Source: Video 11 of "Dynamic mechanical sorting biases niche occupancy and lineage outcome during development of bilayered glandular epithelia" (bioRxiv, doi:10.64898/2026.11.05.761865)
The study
The authors use live imaging of mouse embryonic gland explants and organoids, with drug and genetic perturbations, to ask how cells are positioned in the outer (basal) and inner (luminal) compartments, and how this relates to cell mechanics and lineage.

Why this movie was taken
It is part of a test of whether lineage-regulating pathways affect cell movements. Two mouse mammary organoids grown in Matrigel are shown side by side: left, control (DMSO); right, treated with TRULI, a drug used to activate YAP. Treatment began at time 0 (day 5 of culture) and was kept on throughout. All nuclei carry NLS-mKate2 (grey); no marker of cell identity is shown. According to the methods, organoid movies were taken on a light-sheet microscope, one z-stack every 5 min; the panels appear to be single optical sections, so nuclei can enter or leave the plane. The printed clock runs from 00:00 to 11:55 (read as h:min). Scale bars 25 µm.

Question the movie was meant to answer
How do cells move, change position between the outside and inside, and divide in TRULI-treated organoids compared with control organoids?

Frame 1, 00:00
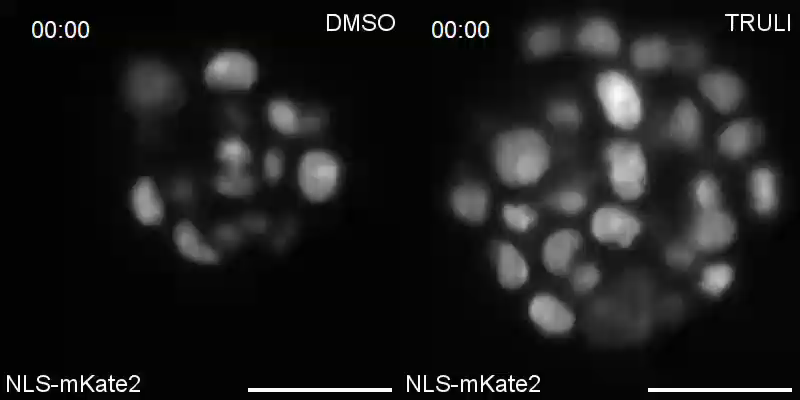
These organoids are small balls of mammary epithelium whose outer cells touch Matrigel and whose inner cells touch only neighbours. In the gland, basal cells hold the outer position through integrin adhesion to matrix and contractility, while luminal cells sit inside, bound by cadherin junctions; in embryonic and early organoid tissue, cells may still exchange places. YAP links position to fate: LATS kinases normally phosphorylate it and keep it out of the nucleus. TRULI inhibits LATS, so YAP should enter the nucleus and, from other work, favour proliferation and basal-like traits. The movie asks whether this alters movement, inside–outside exchange or division.

At time 0 both organoids already have outer and inner nuclei. In the control, several peripheral nuclei are elongated along the surface, as in cells spread on matrix, around a few inner nuclei; the two-lobed central signal could be overlapping nuclei or one misshapen nucleus. The TRULI organoid is wider (about 55 versus 35–40 µm), with a more complete outer ring and many inner nuclei. Treatment has only begun, so this is a starting difference, not a drug effect. The large faint patches in both could be mitotic cells whose NLS reporter has spread into the cytoplasm, or simply out-of-focus nuclei. Position alone does not establish lineage.

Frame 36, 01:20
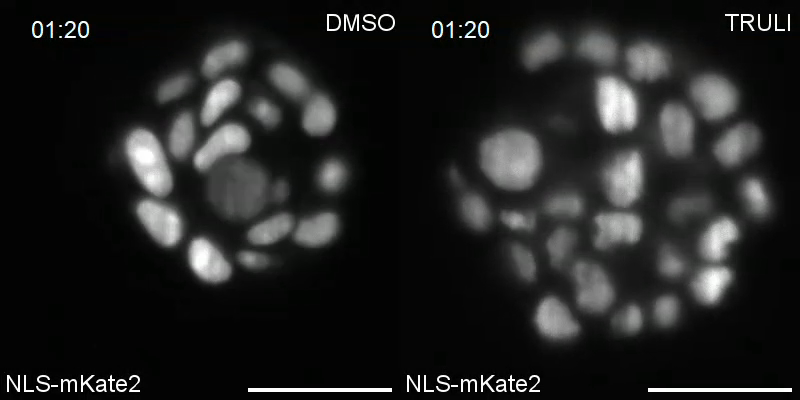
The two organoids differ in how fast their cells move, and already do so in the first 15 minutes. In the control, outer cells travel along the matrix-facing surface: left-side nuclei climb while right-side ones descend, a clockwise flow that suggests partial rotation of the ball, as described in other mammary acini. Cells also cross the optical plane, so the extra inner nuclei do not prove inward movement. TRULI-treated cells mostly keep their neighbours and places. A contrast this early leaves little time for YAP-driven gene expression, so it may partly be a feature of this larger organoid.

Both organoids divide. In the control, an inner nucleus intact at 00:10 disperses its NLS-mKate2 by 00:15, as expected when the envelope breaks down; the cell cleaves by 00:30 and nuclei reform by 00:40. A dim body at the lower edge leaves two nuclei by 00:55, one at the surface and one about 5 µm deeper, so a division across the layer probably placed one daughter inward. A right-surface cell disperses at 00:50 and refills by 01:10, and another inner cell enters mitosis at 01:15. In TRULI, a right-side cell dims from 00:15 and compact nuclei occupy its place by 01:00. The faint lower patch is mitotic too: a nucleus reforms at its outer edge by 00:30.

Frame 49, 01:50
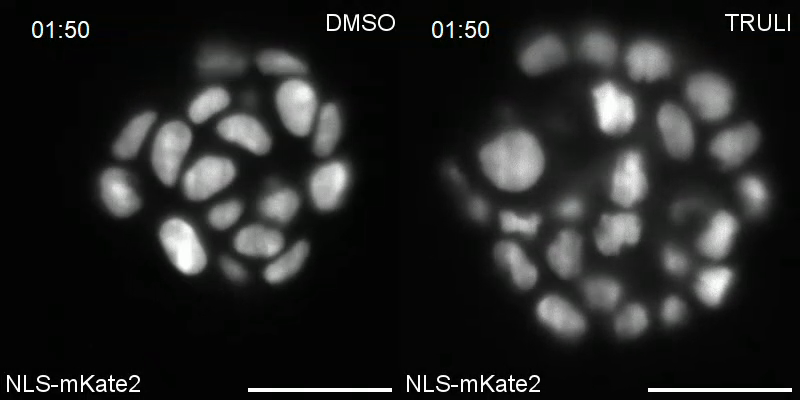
An inner control cell finishes dividing: the dim, rounded cell elongates at 01:25, separates into two at 01:30, and its lower daughter shows a bright nucleus by 01:35, as the nuclear envelope reforms and re-imports NLS-mKate2. The other daughter fades from the section; the small nucleus there by 01:50 could be its own. Both daughters start in the interior, so this division adds inner cells without an inside–outside exchange. The neighbouring nucleus, bent around the mitotic cell, becomes oval after it splits, suggesting that mitotic rounding had pressed on it.

Control outer cells keep moving, but the earlier clockwise flow does not persist: some left-side nuclei now descend, right-side ones barely shift, and others enter or leave the plane. A tilting rotation or independent crawling would fit.

TRULI-treated cells stay nearly in place and none visibly divides. The large round inner nucleus stays bright and intact-looking, without progressing through division, so its size alone does not mark mitosis.

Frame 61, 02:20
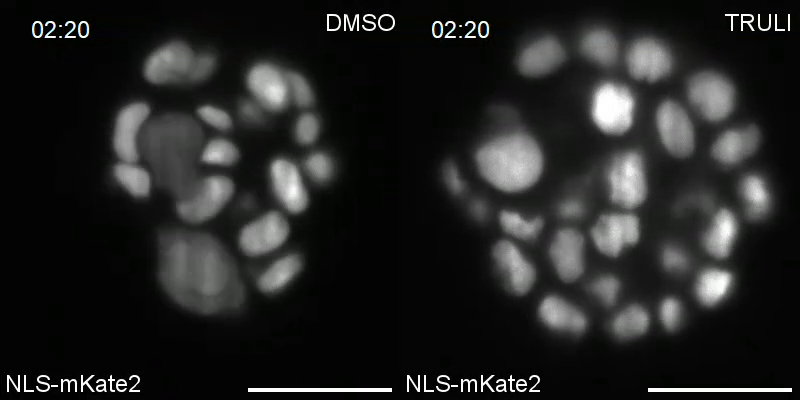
Two control cells enter mitosis almost together, one at the matrix surface and one inside, so division is not confined to either compartment. Both nuclei are intact at 02:05, the inner one already swollen and rounded. By 02:10 NLS-mKate2 fills two large dim cell bodies, as expected when the nuclear envelopes break down and the reporter spreads through the cytoplasm. Neither cell has divided by 02:20, and the surface cell keeps pointed edges, so its rounding is incomplete. The inner cell presses on its neighbours: the adjacent surface nucleus curves around it by 02:20. Its tapering tail may be retained cytoplasm or a second overlapping cell, since a nucleus there disappears at 02:10.

Control surface nuclei at the top part company: the left one slides about 8 µm anticlockwise while a thin one on the right moves about 6 µm the other way, and lower ones move less. Diverging movement argues against steady whole-ball rotation.

TRULI-treated cells still hold their places and show no clear mitosis. The large round nucleus remains intact, but a single section over half an hour cannot establish slower proliferation.

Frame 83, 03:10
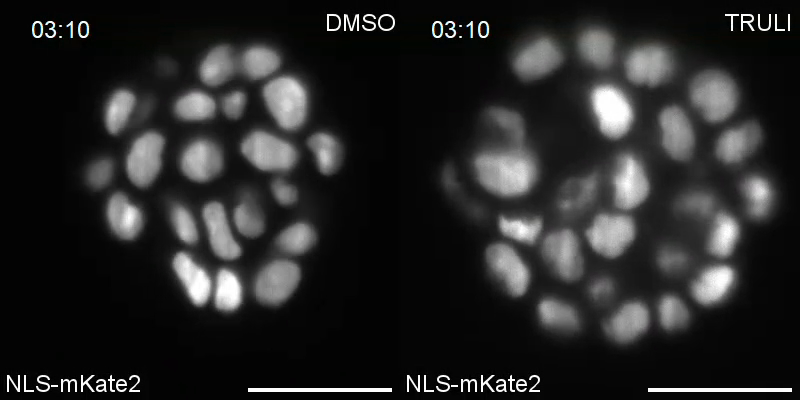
Both control cells leave mitosis. The surface cell cleaves first: by 02:25 a furrow separates two dim halves. Two bright nuclei sit side by side at the same matrix-facing edge by 02:55, probably its daughters after NLS-mKate2 re-import. In the inner cell a brighter band crosses the outer part of the dim body at 02:25, as expected when a daughter nuclear envelope reforms, and it is a compact nucleus by 02:30, still just inside the curved surface nucleus. The sister is not identifiable: the rest of the dim body fades. The large nucleus that comes to lie beneath was an intact neighbour on the far side; it slides about 10 µm into the vacated space by 02:55 and rounds up on the way. Mitotic exit thus leaves room that a neighbour fills. The other neighbour, which the dividing cell had indented, becomes oval, then round, supporting compression during mitosis.

Upper control surface nuclei now flow clockwise, reversing part of their earlier drift, while the bottom pair creeps the opposite way; fluid rearrangement or tilting fits better than steady spinning. Nuclei filling the lower interior probably enter the plane.

TRULI-treated cells still hold position without clear division. Their large nucleus flattens against a neighbour that becomes brighter, suggesting local pressing or a slight focal shift.

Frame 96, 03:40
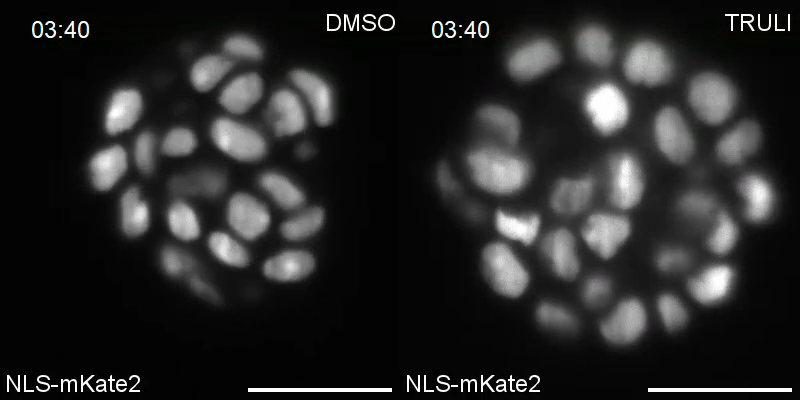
A control cell in the upper-right outer layer passes through mitosis in about 25 minutes. Its large nucleus is intact at 03:10. By 03:15 NLS-mKate2 fills a wide, round, dim cell, as expected after nuclear envelope breakdown, and by 03:35 a bright nucleus occupies its place, indicating re-import. A curved nucleus appears on its matrix-facing side from 03:30. If the two are sisters, this division was oriented across the layer and placed one daughter inward, but the outer nucleus shows first, so it could be a neighbour drawn into the section.

Deeper in the control, the central nucleus fades and a smooth, dim body replaces it. That could be another mitosis or a nucleus leaving focus. Bottom surface nuclei fade while left-surface and right-interior nuclei brighten, so tilting or out-of-plane flow is carrying cells through the section, and an inside–outside exchange cannot be read from it.

TRULI-treated cells keep their neighbours and none divides visibly. Small brightness changes there probably reflect focus.

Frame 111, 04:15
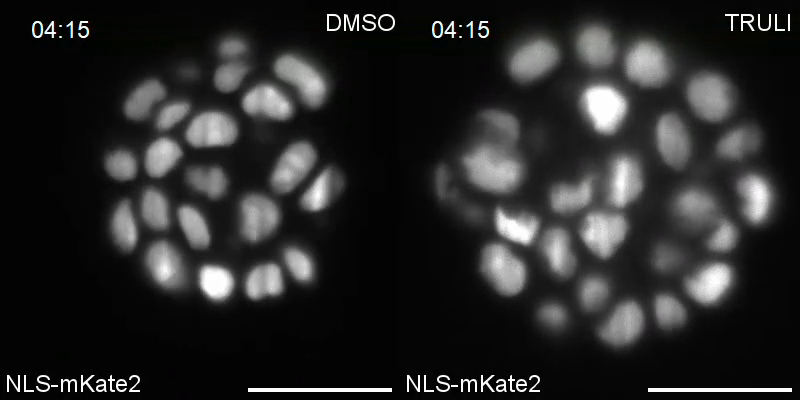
Control cells mostly flow through the optical section over this interval, and no division is clear. At the bottom surface two nuclei brighten into view while a nearby inner nucleus shrinks and disappears. The inner nucleus is still visible beside both newcomers at 04:10, so it did not move outward to become one of them. Upper-left surface nuclei also enter and leave, whereas upper-right and lower-left ones persist. Turnover on opposite flanks with steadier nuclei between them would fit the ball tilting about an axis within the plane, probably with some local rearrangement.

The dim central body nearly vanishes by 03:50 and a single nucleus brightens there afterwards. This weakens the mitosis reading, though a division along the viewing axis remains possible. The stacked upper-right pair stays one outside the other, without settling whether they are sisters.

TRULI-treated cells keep their neighbours and do not divide visibly; a central nucleus changes outline, from deformation or a slight focal shift. The contrast in motility therefore persists, but it still cannot be separated from the starting size difference.

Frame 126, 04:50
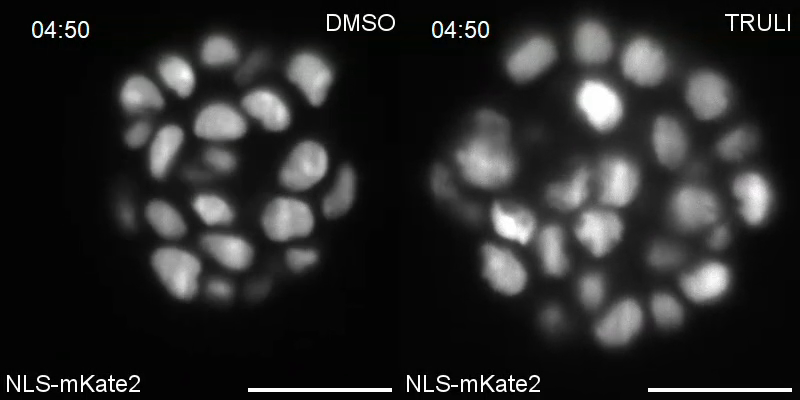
Control cells keep rearranging around one another, and no clear division occurs in either organoid. At the bottom surface, the very bright compact nucleus dims and shrinks from 04:25 but stays at the edge as a small faint nucleus to 04:50, while an inner nucleus brightens just above it. Both are visible together throughout, so the pair does not show a surface cell moving inward. The bright cell is probably sliding out of the section; no dim, rounded mitotic body follows it.

The large inner nucleus at lower right shifts about 5 µm outward, toward a gap between two surface nuclei, without visibly reaching matrix. An upper-right surface nucleus changes from curved along the matrix to tapering inward, which could mean the cell is reshaping or is being cut at another level. Bottom and left surface nuclei fade as an upper-left one appears, so tilting still contributes.

TRULI-treated cells keep their neighbours, with only slight changes in outline and brightness. Their sustained stability suggests restricted rearrangement, though not its cause.

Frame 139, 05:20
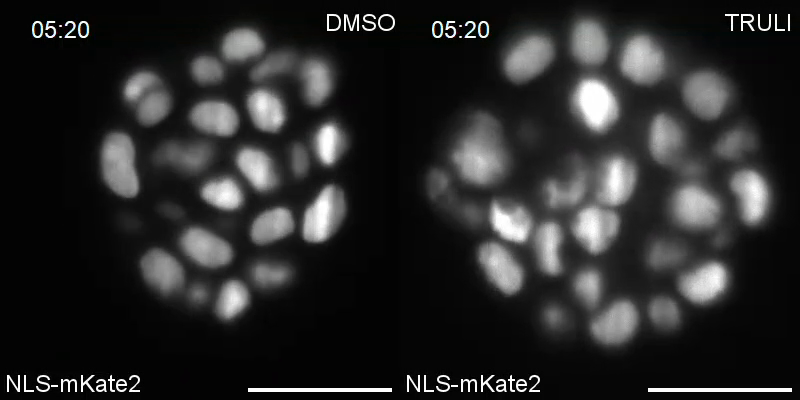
Control cells keep streaming through and past one another, while no clear division occurs in either organoid. A surface cell appears on the left flank and another on the right, each as a nearby inner nucleus fades. Old and new nuclei are visible together around 05:00–05:05, so these were not inner cells moving out to matrix. With another inner nucleus brightening from 04:55, cell flow or tilting across the section fits better.

The lower-right inner cell that had approached a surface gap now moves back inward by about 3 µm, while a surface nucleus lies across its outer side. That approach did not produce an exchange here. At the upper left, a small nucleus slides about 5 µm along the edge and tucks against its neighbour, which curves around it. This could begin an inward displacement, but its matrix contact is unseen.

The dim left interior patch lacks a rounded mitotic outline and is probably defocused nuclei. TRULI-treated cells again keep their neighbours, their small outline changes giving no sign of rearrangement.

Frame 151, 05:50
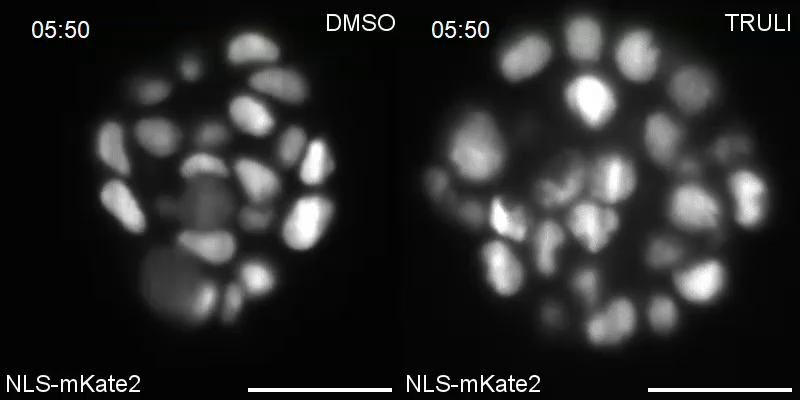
Two more control cells enter mitosis within about ten minutes of each other, one inside and one at the lower-left matrix surface. The inner nucleus comes into the section from 05:25. By 05:40–05:45 its NLS-mKate2 is diluted through a wide, dim cell, as expected once the nuclear envelope breaks down. The surface nucleus swells and rounds at 05:45, then gives way by 05:50 to a dim body about 11 µm across. Neither cell has cleaved.

Both cells seem to push on their neighbours: the nuclei flanking the inner one become a cap above and a concave edge below, and the bottom surface nuclei narrow beside the other. Mitotic rounding, driven in other cells by cortical tension and osmotic swelling, would explain this.

The tucked upper-left pair fades while still side by side, so no exchange is shown. The dim left interior patch gives way to intact nuclei, supporting defocus. TRULI-treated cells keep their neighbours and show no clear division.

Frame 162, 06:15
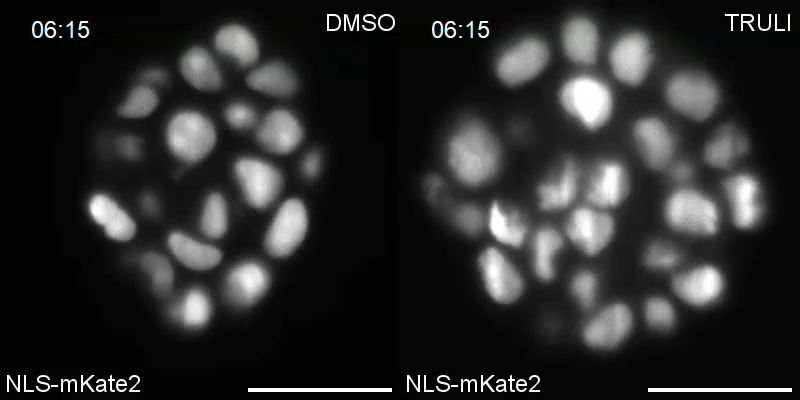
Both control divisions reach mitotic exit, each staying in its own compartment as far as this section shows. The inner cell cleaves first: its dim body becomes two side-by-side halves by 05:55, and each holds a narrow nucleus by 06:05, as envelopes reform and NLS-mKate2 is re-imported. The right daughter then brightens while the left fades, probably leaving the section. Both start in the interior, again adding inner cells without exchange. The surface cell stays dim until about 06:05; by 06:10 a curved nucleus regains reporter at the same edge. Its sister is not identifiable, as the bright bottom nucleus was already a neighbour, so division orientation is unknown.

Above the inner daughters, a faint nucleus becomes large, round and sharp by 06:05. It could be entering the section or swelling before mitosis, but its envelope remains intact. Surface nuclei fade on the left and right flanks as one appears near the top, consistent with continued tilting or flow.

TRULI-treated cells keep their neighbours and do not visibly divide; upper-right nuclei only brighten in place.

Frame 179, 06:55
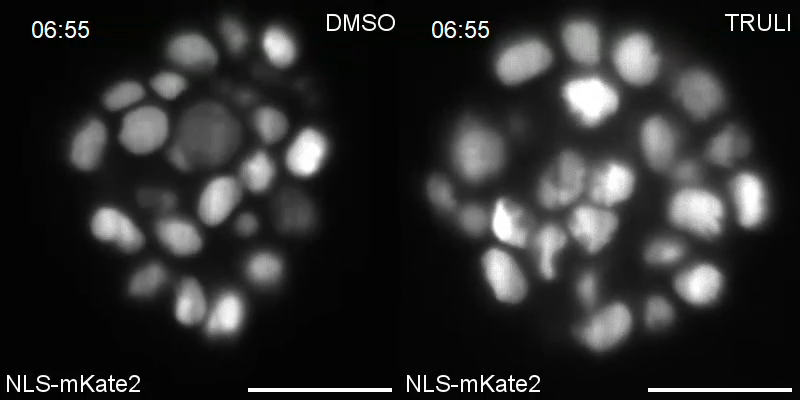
Mitosis picks up in the control, inside and at the matrix surface. The large round upper nucleus proves to have been swelling before division: it stays intact until 06:40, then by 06:45 NLS-mKate2 fills a dim, round cell about 11–12 µm wide, indicating nuclear envelope breakdown. It has not cleaved by 06:55.

On the left flank, an already mitotic cell is in view by 06:30, rounded at the surface, and by 06:45 a curved nucleus regains reporter at its outer edge. That daughter stays outside. The nucleus just inward was visible before mitotic exit, so it is a neighbour, and the sister remains unidentified. On the right, a shrinking surface nucleus gives way to a dim body at 06:45; this could be a third mitosis or one cell replacing another in the section.

The two inner nuclei stacked by 06:30 had no preceding dim phase, so one probably entered the plane. TRULI-treated cells keep their neighbours, with only small outline changes and no clear division.

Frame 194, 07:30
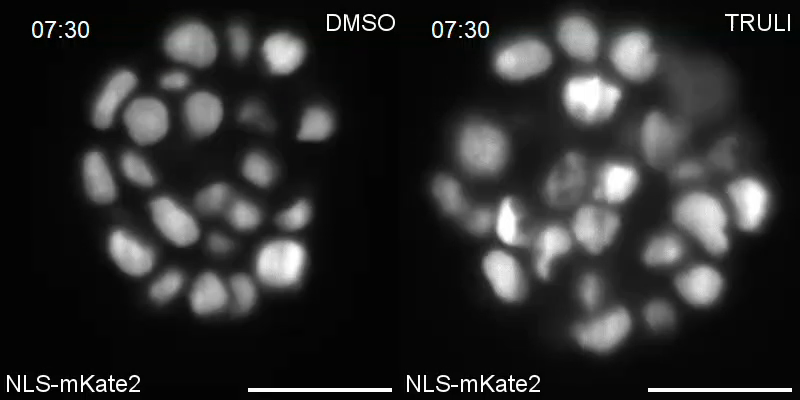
The TRULI organoid now shows its first clear mitotic entry in several hours. An upper-right surface nucleus dims and loses its edge at 07:15, and by 07:20 NLS-mKate2 fills a wide, faint cell about 12 µm across, as expected after nuclear envelope breakdown. It has not cleaved by 07:30. TRULI-treated cells can therefore still enter mitosis while most keep their neighbours, so low movement here is not simple arrest of the cell cycle.

Both pending control mitoses exit at about 07:05. The inner upper cell regains a curved nucleus inside its dim body, which becomes oval by 07:10. The nucleus on its left was already visible, so it is a neighbour. The right-flank body also forms a nucleus, along its outer side, confirming the uncertain third mitosis. Each visible daughter stays in its mother's compartment; neither sister is identifiable.

Control left-flank surface nuclei fade and others replace them, while a lower-right one becomes large and bright, so flow or tilting continues without a demonstrable exchange.

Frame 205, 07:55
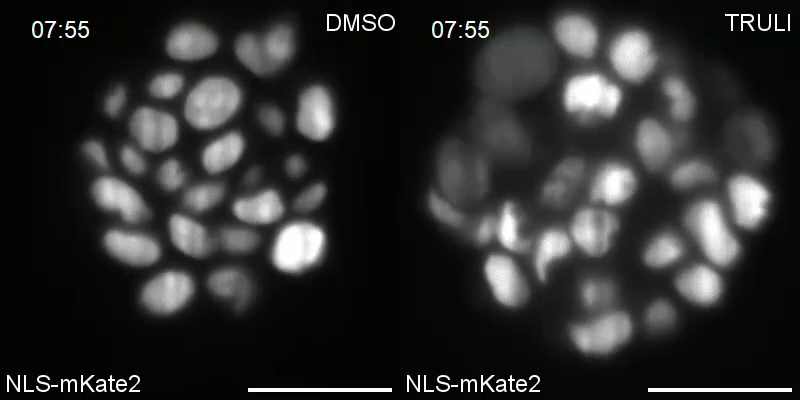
Mitosis now clusters in the TRULI organoid, so its earlier lack of divisions was not lasting arrest. The upper-right cell cleaves at 07:35 into two dim bodies, and the deeper one regains a curved nucleus by 07:45 as NLS-mKate2 is re-imported. Its probable sister stays faint nearer the surface, suggesting an oblique division that placed one daughter inward, though its matrix contact is unseen. A left-flank nucleus disperses its reporter at 07:35, rounds to about 13 µm, and cleaves by 07:55. The upper-left surface cell disperses at 07:45 and remains uncleaved. A dim right-flank body from 07:35, with an oval nuclear outline by 07:55, is probably a fourth mitosis.

A left surface nucleus flattens beneath the rounded cell, probably compressed, while most others keep their neighbours. Whether the burst reflects YAP activation or chance synchrony is unclear.

Control nuclei fill the central gap without a preceding mitotic phase, fitting continued flow through the section. One upper inner nucleus swells but stays intact.

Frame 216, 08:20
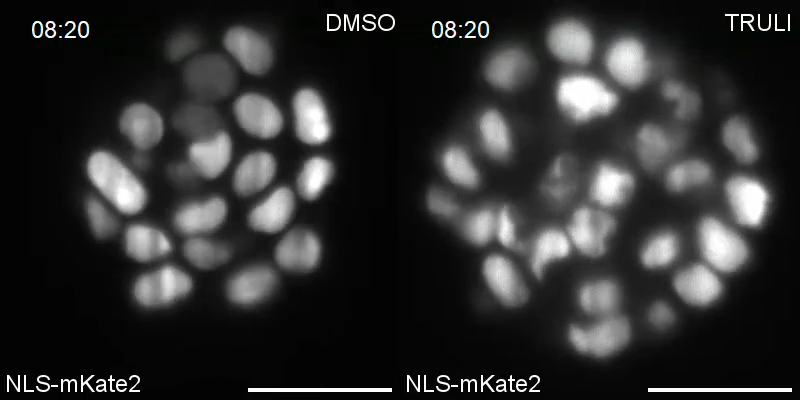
The TRULI burst now resolves into new nuclei near the outer layer. On the left flank, the two dim halves each regain a compact nucleus by 08:05, then sharpen into paired ovals by 08:20 as NLS-mKate2 is re-imported. One sister lies at the edge and the other about 8 µm away, slightly deeper, so whether both touch matrix is unclear. The upper-left cell loses its round outline at 08:05 and holds one visible nucleus by 08:15; its sister is missing from the section. The right-flank cell's nucleus refills in place, supporting a fourth mitosis. The flattened left surface nucleus grows rounder, as expected if compression eased. Other cells keep their neighbours, so these divisions trigger no wider rearrangement.

In the control, the swollen upper inner cell enters mitosis at 08:05, rounds to about 12 µm and cleaves by 08:20 into stacked halves, one toward the surface and one deeper. The nucleus beneath is pressed into a wedge. Surface nuclei fade or brighten around it, so flow or tilting continues without a clear exchange.

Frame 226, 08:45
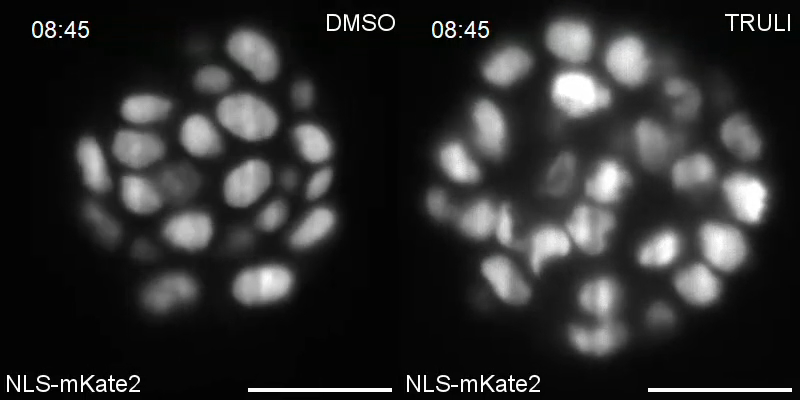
The control's upper inner division yields one clear daughter. At 08:25 a curved band marks reporter re-import along the outer side of the upper half, and it becomes a compact oval nucleus near the top edge by 08:40. Its matrix contact is unseen. The lower half is harder to follow: by 08:25 it has faded, and a dim body about 10 µm wide lies some 9 µm deeper. That body weakens at 08:35 and is rounded again at 08:40–08:45. It could be the sister pushing inward past its neighbour, but a faint body was already there at 08:20, while the lower half was still in its own place, so another cell, possibly in mitosis itself, fits better. A small nucleus that brightens beside it was also faintly present earlier and is not the sister. The wedge-shaped neighbour curves around the dim body, then becomes oval by 08:40, as expected when local pressing eases.

One control left-flank surface nucleus climbs and one on the right descends by about 5 µm, while those next to them and the bottom pair barely follow, so this is not a whole-ball turn. Others enter at the upper left, so flow or tilting continues.

In TRULI, the recent daughters keep their positions and the upper-left nucleus brightens into an oval, fitting continued re-import. No new mitosis begins, and neighbours still do not rearrange.

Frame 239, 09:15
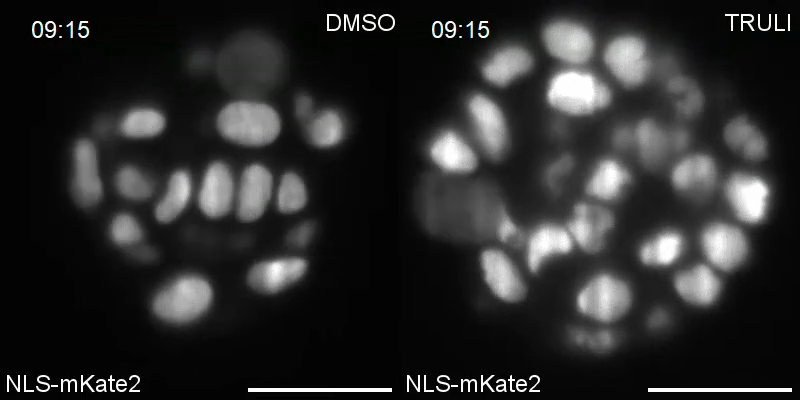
Each organoid sends a cell at its outer layer into mitosis. In the control, the top nucleus stays intact until 09:10, then by 09:15 NLS-mKate2 fills a dim, round cell about 12 µm wide, showing nuclear envelope breakdown. It is unlikely to be the daughter born nearby at 08:20–08:25, since re-entry so soon is implausible. The smaller neighbour, now faded, is a better candidate. In TRULI, a left-flank nucleus disperses by 09:05 into a body about 15 µm across. A fainter nucleus beside it vanishes as the body expands, hidden, displaced or perhaps dividing too. The adjacent recent daughter shifts about 2 µm away, probably pushed, while other cells hold position.

Control inner nuclei form a side-by-side row, their long axes pointing across the ball. Two brighten into the plane without a preceding mitotic phase, while the leftmost shifts inward about 6 µm and bends, suggesting crowding. Inner and right-surface nuclei below fade, so flow or tilting continues. The dark band there need not be a lumen, because only nuclei are labelled.

